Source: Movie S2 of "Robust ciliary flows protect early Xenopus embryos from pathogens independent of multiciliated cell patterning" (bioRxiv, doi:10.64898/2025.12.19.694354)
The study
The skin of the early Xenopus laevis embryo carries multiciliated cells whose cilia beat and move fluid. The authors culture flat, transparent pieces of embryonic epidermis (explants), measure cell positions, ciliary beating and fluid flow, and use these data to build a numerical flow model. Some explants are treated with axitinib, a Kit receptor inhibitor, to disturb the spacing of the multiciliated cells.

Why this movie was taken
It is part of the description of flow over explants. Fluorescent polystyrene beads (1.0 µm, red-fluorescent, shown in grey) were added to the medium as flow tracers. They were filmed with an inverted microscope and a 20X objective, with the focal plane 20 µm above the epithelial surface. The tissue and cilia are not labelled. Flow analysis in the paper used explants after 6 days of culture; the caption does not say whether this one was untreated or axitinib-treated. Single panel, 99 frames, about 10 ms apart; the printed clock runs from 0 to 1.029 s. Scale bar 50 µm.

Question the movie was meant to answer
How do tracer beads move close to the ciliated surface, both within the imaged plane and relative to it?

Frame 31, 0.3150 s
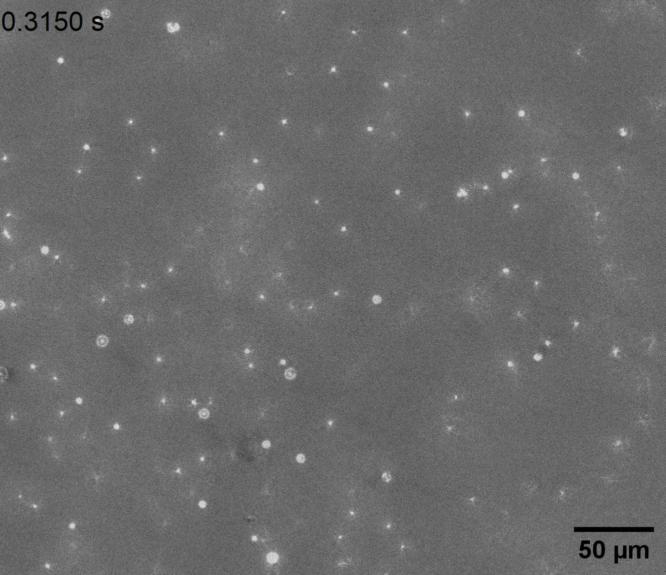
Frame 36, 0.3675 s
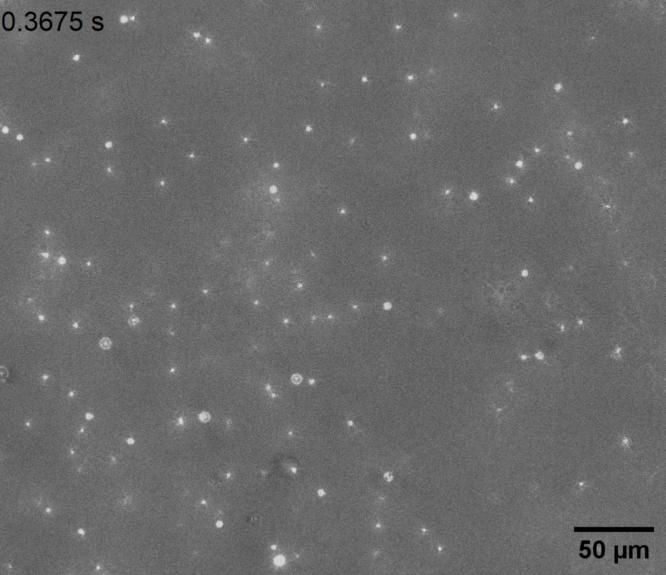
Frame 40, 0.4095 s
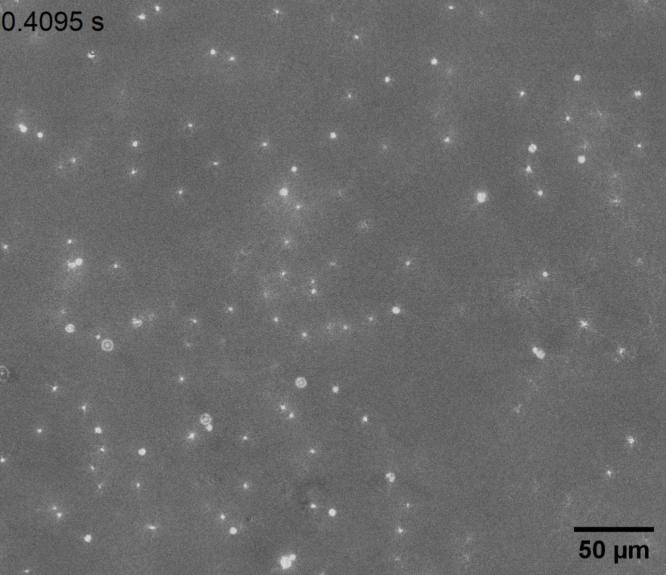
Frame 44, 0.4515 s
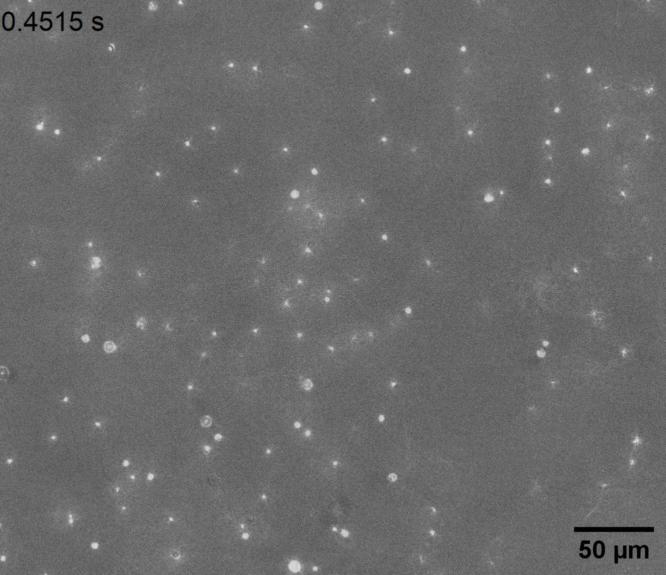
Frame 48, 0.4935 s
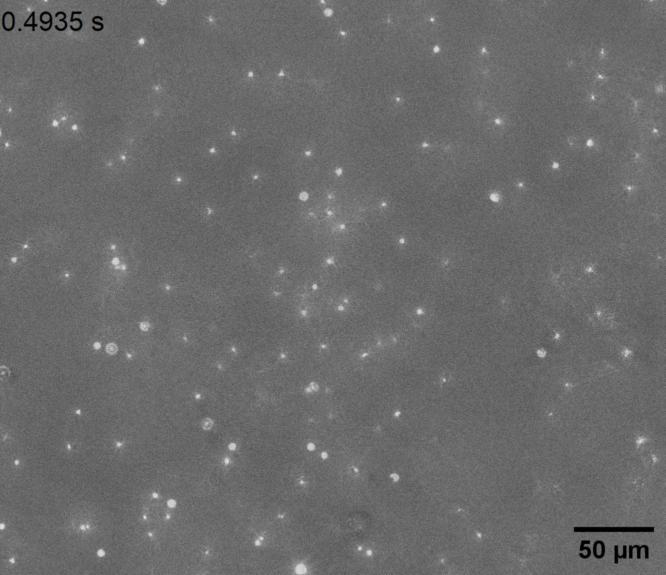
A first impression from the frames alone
A compact bead stays almost in place while points stream past, so slow does not always mean ringed. A bright, fairly compact disc right of centre, probably already present near frame 1, barely moves from about frame 29 to 73. It then creeps obliquely toward the upper right, with a total drift of only about 15-30 µm. Late on it tightens to a small spot, yet remains slow at a few tens of µm/s. The notes link slowness to discs and rings, hence to height. This bead looks close to focus, so height alone cannot easily explain it. Inference: it may mark a lateral lull or stagnation point between ciliated patches at 20 µm height, or a bead tethered to mucus. A fixed lull would be a direct footprint of multiciliated cell spacing.

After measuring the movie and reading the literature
The slow bead is blurred, not trapped
One tracer bead creeps while others stream past, but it is blurred for almost the whole movie and two sharper beads cross its spot several times faster, so the spot is not a still point in the flow; the bead is probably at another height, most likely nearer the skin.

Two tests could not be run: height was never calibrated, and the cilia beneath this field were not filmed. What follows separates bead positions, which are seen, from heights, which are inferred.

The first reader saw a bead on the right that barely moves, took it to be near focus, and suggested a dead spot between ciliated cells, or a tether.

The slowness is real. This one bead drifts 27.9 µm in the whole movie, at about 19 µm/s in frames 44-73 and nearly 50 at the end. A typical compact bead does 312 µm/s.

The compactness is not. Its half-maximum radius is 2.2 µm early and almost 3 µm mid-movie, when it is a clear ring; it tightens only in about the last six frames. The film appears background-subtracted, so a dark ghost where the bead lingers cuts its image into crescents.

The reader's own refuting test is whether compact beads cross the spot at normal speed. Two of two do so much faster. One passes 5 µm away at 241 µm/s. The other nearly overlaps the slow bead, at about 143 µm/s, an approximate value because the images merge. Across the movie, without selecting on speed, blurred beads are slower than compact beads at the same place in 55 of 59 cases, and in 29 of 30 for the widest.

The best reading, an inference, is a freely carried bead outside the focal plane, most likely just below it in the slow layer beside the skin. The source paper plots this layer: measured speed falls steeply from 30 to 10 µm (Fig. S6a). It also cites this movie for occasional vertical displacement. A tether is unlikely, since the bead keeps drifting along the local flow.

Several measurements go against a pure height account. Within this bead, image size and speed are unrelated, and in other wide beads the relation is mixed, negative in 11 of 16. In its last six frames the bead is nearly compact yet still slow (48±16 µm/s), and no compact bead passed within 10 px of that last position. At the lower right, 5 of 8 compact beads run below 120 µm/s, so sideways slowing may contribute. That leaves the reader's general remark, that slow beads need not be ringed, possibly true elsewhere in the field, but for few beads (5 of 230 compact beads below 100 µm/s), some with irregular images. The paper already maps patchy speed near cilia (Fig. 3H).

The nearest outside paper opened, PMC5510807, relates bead speed to distance from human nasal cilia. Little is left as new. The finding is ordinary.

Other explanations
1. A stagnation point at focus height at this site (about 5%). For: slow throughout; nearly compact at the end. Against: 2 of 2 compact crossers at 143-276 µm/s, the first reader's own refutation condition. Only two crossers, so the sampling is thin.
2. Milder regional slowing at focus height, added to the height effect (about 40% as contributor, not exclusive). For: in the region x>560, y>300 px, compact beads have median 102 µm/s against 321 elsewhere, and 5 of 8 beads are below 120. The neighbouring disc stays at 68-94 µm/s as it tightens to 1.5 µm. Against: crosser 1 does 276 there; track 200 does 191.
3. Tethered to mucus (about 5%). For: slow. Against: 28 µm continuous drift up-right like the passing beads, no pivot or recoil seen. Not tested by longer filming.
4. Aggregate (about 5%). Against: integrated flux about 5,000-6,000, within that of other discs of similar radius (4,785-6,475).
5. Subtraction artefact: explains crescents and may shift apparent size; cannot create slow motion.

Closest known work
Source preprint Fig. S6a (opened) is closest: measured mean speed falls towards the surface. Differs: averages, not single beads.
PMC5510807 (opened): beads beside human nasal cilia, speed against distance above the cilia. Same: speed depends on distance from the ciliated wall. Differs: side view, no use of blur, fastest nearest the cilia.
PMC12779159 (opened): simulated cilia clusters; speed near zero at the cell surface, peak near the tips, swirls at cluster scale. Differs: simulation.
PMC3104330 (seen in search, not opened): depth from multi-focal images.
What is left as new: only the in-movie count that blurred beads are slower than compact ones at the same place (55 of 59), an uncalibrated restatement of the known profile.

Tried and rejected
Fixed lull tested with compact beads: rejected at the site (2 of 2 faster). The test can detect slow compact flow: it finds 5 of 8 slow at lower right. Within-bead link between tightening and speed: none in this bead, mixed in others (11 of 16 negative), so not claimed. My earlier count of 18 of 18 tracks included fragments of the same bead; after merging it is 10 of 10, and the unselected test is 55 of 59. Depth from disc radius: not used, no calibration. Matching S1 cilia to S2: not possible.

